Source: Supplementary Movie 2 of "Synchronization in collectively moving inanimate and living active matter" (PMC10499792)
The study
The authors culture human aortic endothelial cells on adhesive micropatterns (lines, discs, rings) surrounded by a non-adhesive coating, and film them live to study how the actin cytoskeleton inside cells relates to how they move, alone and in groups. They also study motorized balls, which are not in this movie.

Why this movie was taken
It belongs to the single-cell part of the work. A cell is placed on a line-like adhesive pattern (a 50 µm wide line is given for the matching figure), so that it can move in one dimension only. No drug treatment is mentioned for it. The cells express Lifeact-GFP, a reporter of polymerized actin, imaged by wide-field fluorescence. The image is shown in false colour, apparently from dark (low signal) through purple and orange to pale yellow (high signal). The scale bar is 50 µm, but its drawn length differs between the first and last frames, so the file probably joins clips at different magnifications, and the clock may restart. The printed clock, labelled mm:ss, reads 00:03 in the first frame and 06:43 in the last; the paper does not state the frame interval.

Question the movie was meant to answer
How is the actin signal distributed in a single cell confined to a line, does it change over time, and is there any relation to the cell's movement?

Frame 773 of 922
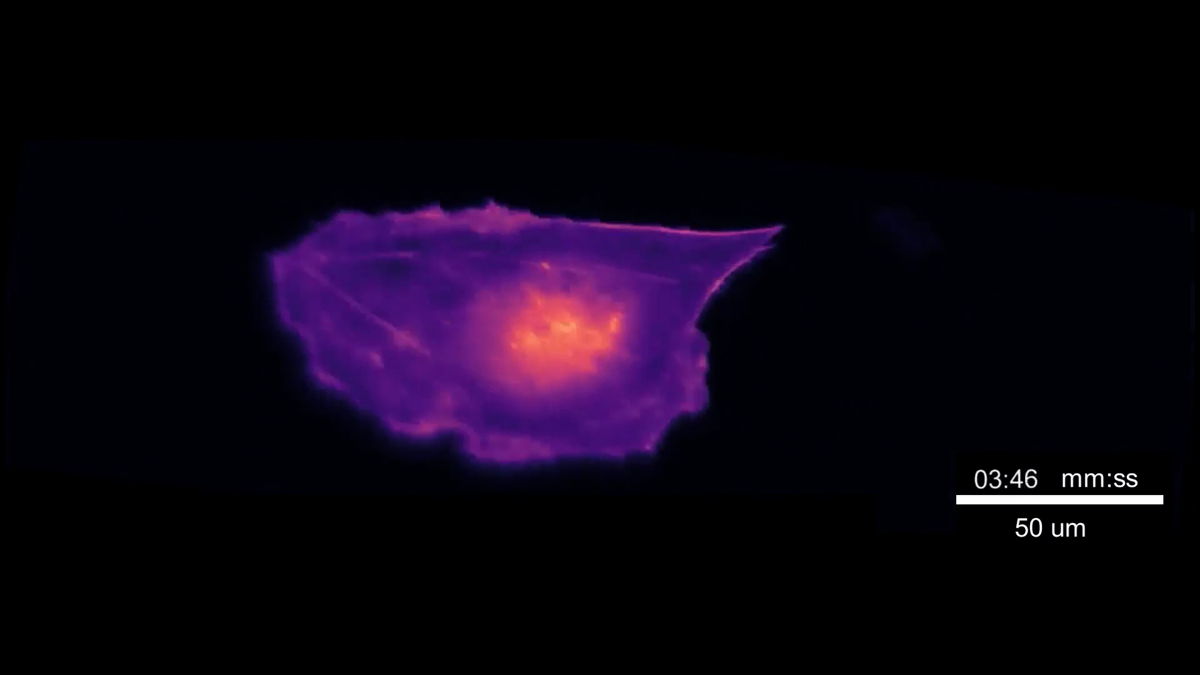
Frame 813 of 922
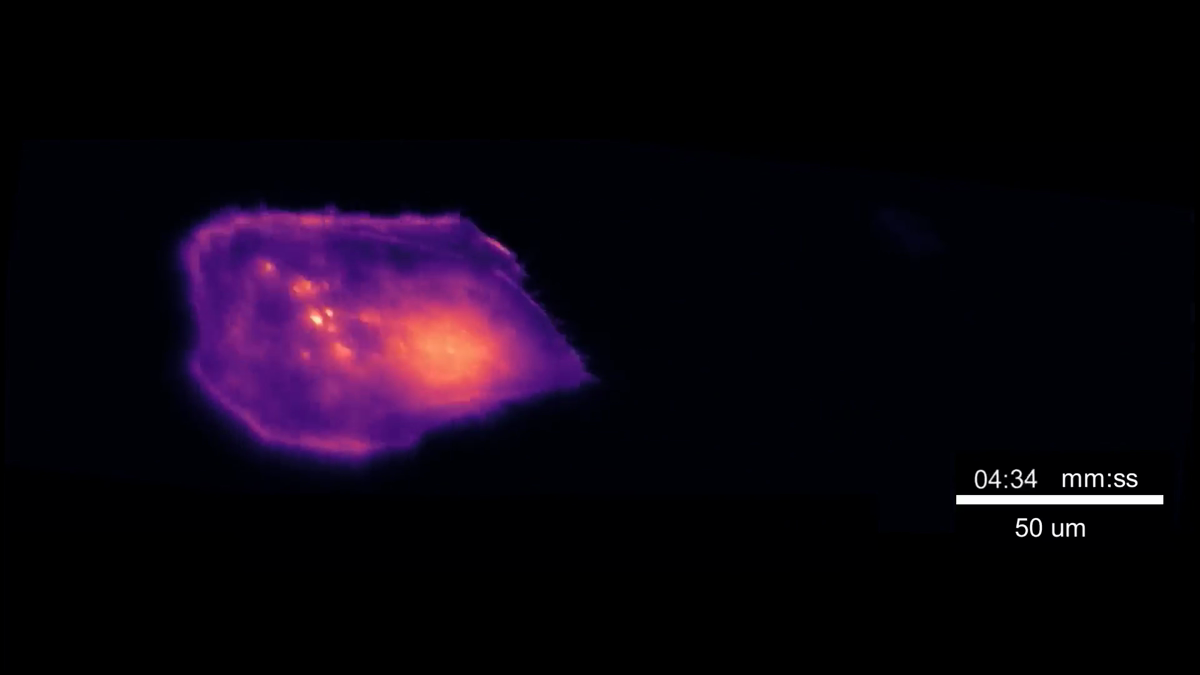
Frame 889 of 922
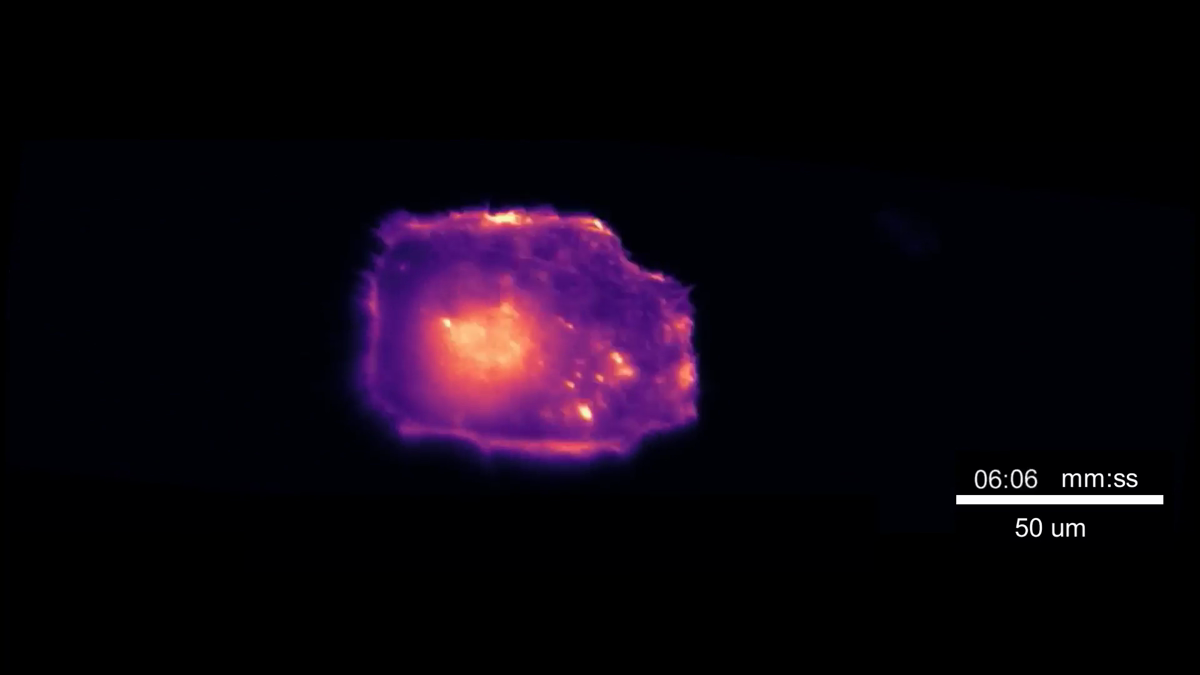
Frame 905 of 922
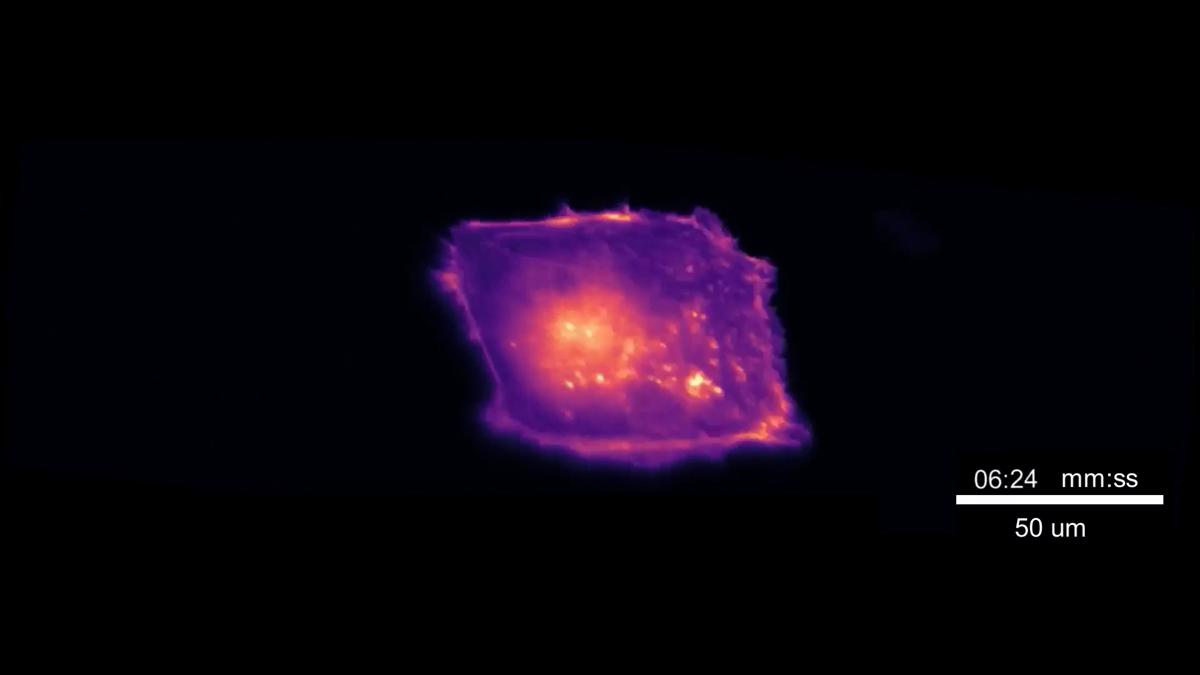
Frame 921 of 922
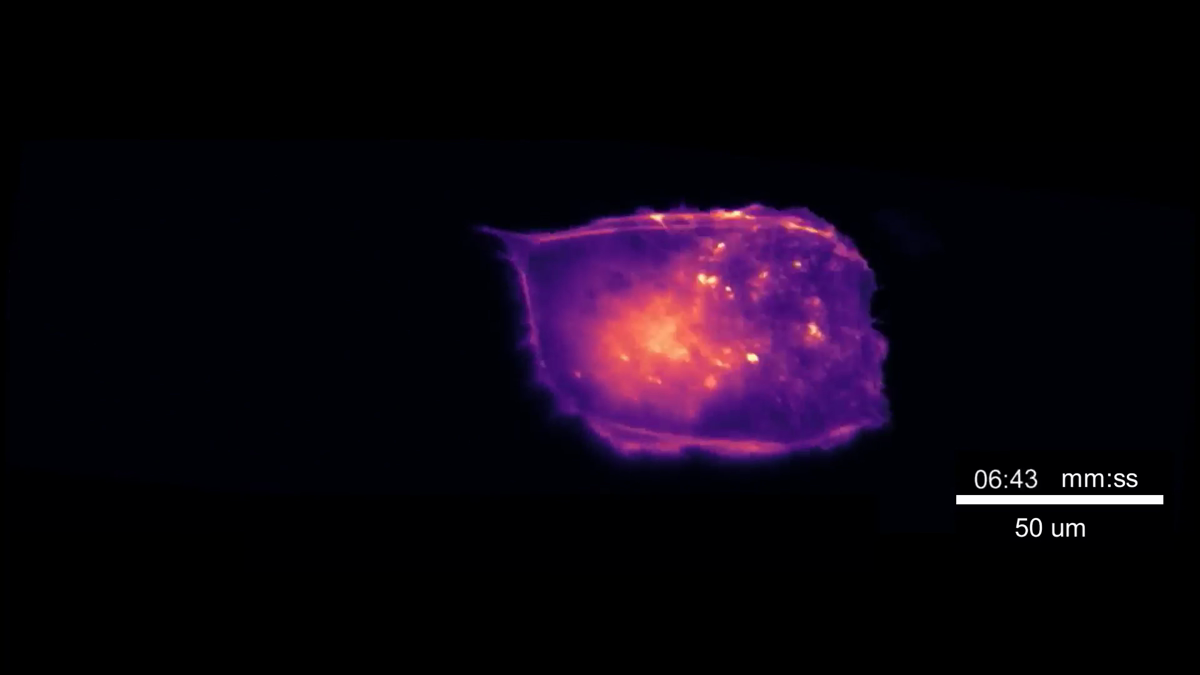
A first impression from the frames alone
Two similar tails of the same end have opposite fates: one is rescued into a front, the other collapses. The original front narrows into a long, pointed process twice. At 03:31 it carries a bright tip and a wave is about to reach its root; by 03:46 it is a broad front again. At 05:48 a similar but dim-tipped tail has no wave coming toward it, as arcs form on the far side of the body, and it is lost by 06:06. The comparison within one cell suggests that the fate of a narrow process is not set by its shape alone and that an arriving actin wave may reverse a retraction already under way. The link to the wave is inference from one rescue and one collapse.

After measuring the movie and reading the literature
Actin waves accompany replacement of two narrow tails
In one crawling cell, both of two narrow ends reached by a travelling actin wave lost their pointed tip and gained a broad edge beside it, while two other tails simply pulled in, one of them despite an earlier bright actin patch at its base; whether the wave causes the broad edge is untested.

What could not be tested comes first: no movie perturbs the waves, and four narrow-end events in one cell cannot separate wave arrival from the pull of the opposite end. The first reader saw one end of this cell taper twice with different outcomes and proposed that an actin wave rescued the first. The two outcomes are real; the rescue is not what the pixels show.

In the first episode the left end thinned from 33 to 16 um (frames 735-761) while its tip still crept outward about 10 um. It was narrowing, not retracting. A wave from the right crossed the cell and lit the tail root at 763-767. The tip then came back 17 um, while the concave flank beside it swelled, gaining 1060 um2 and losing 224 by frame 773. The broad end at 03:46 is new lamella next to a lost tip. The tip's bright cap was already fading at 761-763, so the order of wave and tip release is unresolved.

In the second episode the actin arcs stayed on the right. The tip sprang back 48 um in one stored step, with +3 and -1184 um2. Its dimness is not evidence: intensities overlap those of the first tail and the tip lay close to the field border.

Two right-hand events in the same cell give a mixed picture. A horn vanished as an arc reached that edge, leaving a broad bright border (775-777), but this side lost more area than it gained and soon tapered again. The next tail had a bright patch at its root; the flank widened, yet the tail collapsed (791-813). So both full-wave events (2 of 2, one cell) ended with a lost tip and a broad edge, and a local patch did not save a tail. In one Movie 1 cell a wave at a concave border is followed by filling of that border, judged by eye.

My preferred reading, about 50%, is that a full wave meeting the free edge at a tail root builds lamella there while the tip is lost. The chief rival, about 25%, is polarity: the opposite end shrank during the recovery and grew during the collapse.

In the parts I read, the paper treats line cells as wave frequency against speed. The nearest opened paper reports Rho/Rac waves that reach the rear, which then retracts. What is left as new is the broad edge beside the lost tip, in two events of one cell: a new case of a known kind.

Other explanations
Treated as exclusive alternatives, with the best explanation at about 50%.
1. Tug-of-war or polarity state sets fate and the wave only follows it: about 25%. For: in the recovery the right side shrank (2971 -> 2159 um2, 755-765), in the collapse it grew (3228 -> 3683, 859-875). It fits both left tails as well as the wave does. Against: none that is independent.
2. Recoil-induced spreading after tip release: about 12%. For: left tip cap already fading at 761-763; the right broad edge appears in the same step as the recoil. Against: left flank glows at 763 before the 17-um recoil; the arc is present at 775 before the horn goes.
3. The wave reverses a retraction already under way (first reader): about 5%. Against: the tip was still advancing while narrowing and pulled back only from 763 on.
4. Tip adhesion or tip actin sets fate: about 5%. Intensities overlap; adhesion is not imaged.
5. Display or clip artefact: about 3%. No splice seen; the largest step (875-877) is the recoil. Possible clipping affects only the second tail's tip.

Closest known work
Nearest, opened: PMC7380942. Rho/Rac activity waves from the front reach the rear and the rear retracts. Same: wave arrival coincides with loss of the rear tip. Differs: GTPase activity, MDA-MB-231 cells, and the rear is not described as becoming a front in the passages read. Left as new: a broad lamella appearing beside the lost tip, in 2 events of one endothelial cell.
PMC6413885 (opened): cortical waves and protrusion organization in Dictyostelium; no narrowed tails in passages read.
PMC3206032 (opened): ventral actin waves with integrin engagement in U2OS and other mammalian cells, defined as independent of the cell edge; no tail fate.
PMC11378911 (opened): excitable Rho pulses in HUVEC edge retraction; SLK/LOK inhibition leaves processes that fail to retract; no actin wave reaching a tail in passages read.
PMC7153896 (listing only): cells depolarize and repolarize on microlanes.
Weiner 2007 actin-based wave generator: seen only as a reference inside PMC3206032, not opened.

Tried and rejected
Tip brightness as a predictor: ranges overlap, one tip near the field border. Splice or duplicate frames: not seen. Wave-area measure as a clean detector: it has a baseline of 23-80 um2 on the left at 735-761 and counts edge brightness too, so it supports but does not define arrival. More tails from the first cell: one narrow end found, not scored. Repeats in Movies 3 and 5: not testable. Absolute wave and retraction speeds: not given, since the clock's real unit is uncertain. Intensities come from an inferno inversion (mean colour residual 4.5; magma fitted better, 2.9), so they are comparative only.

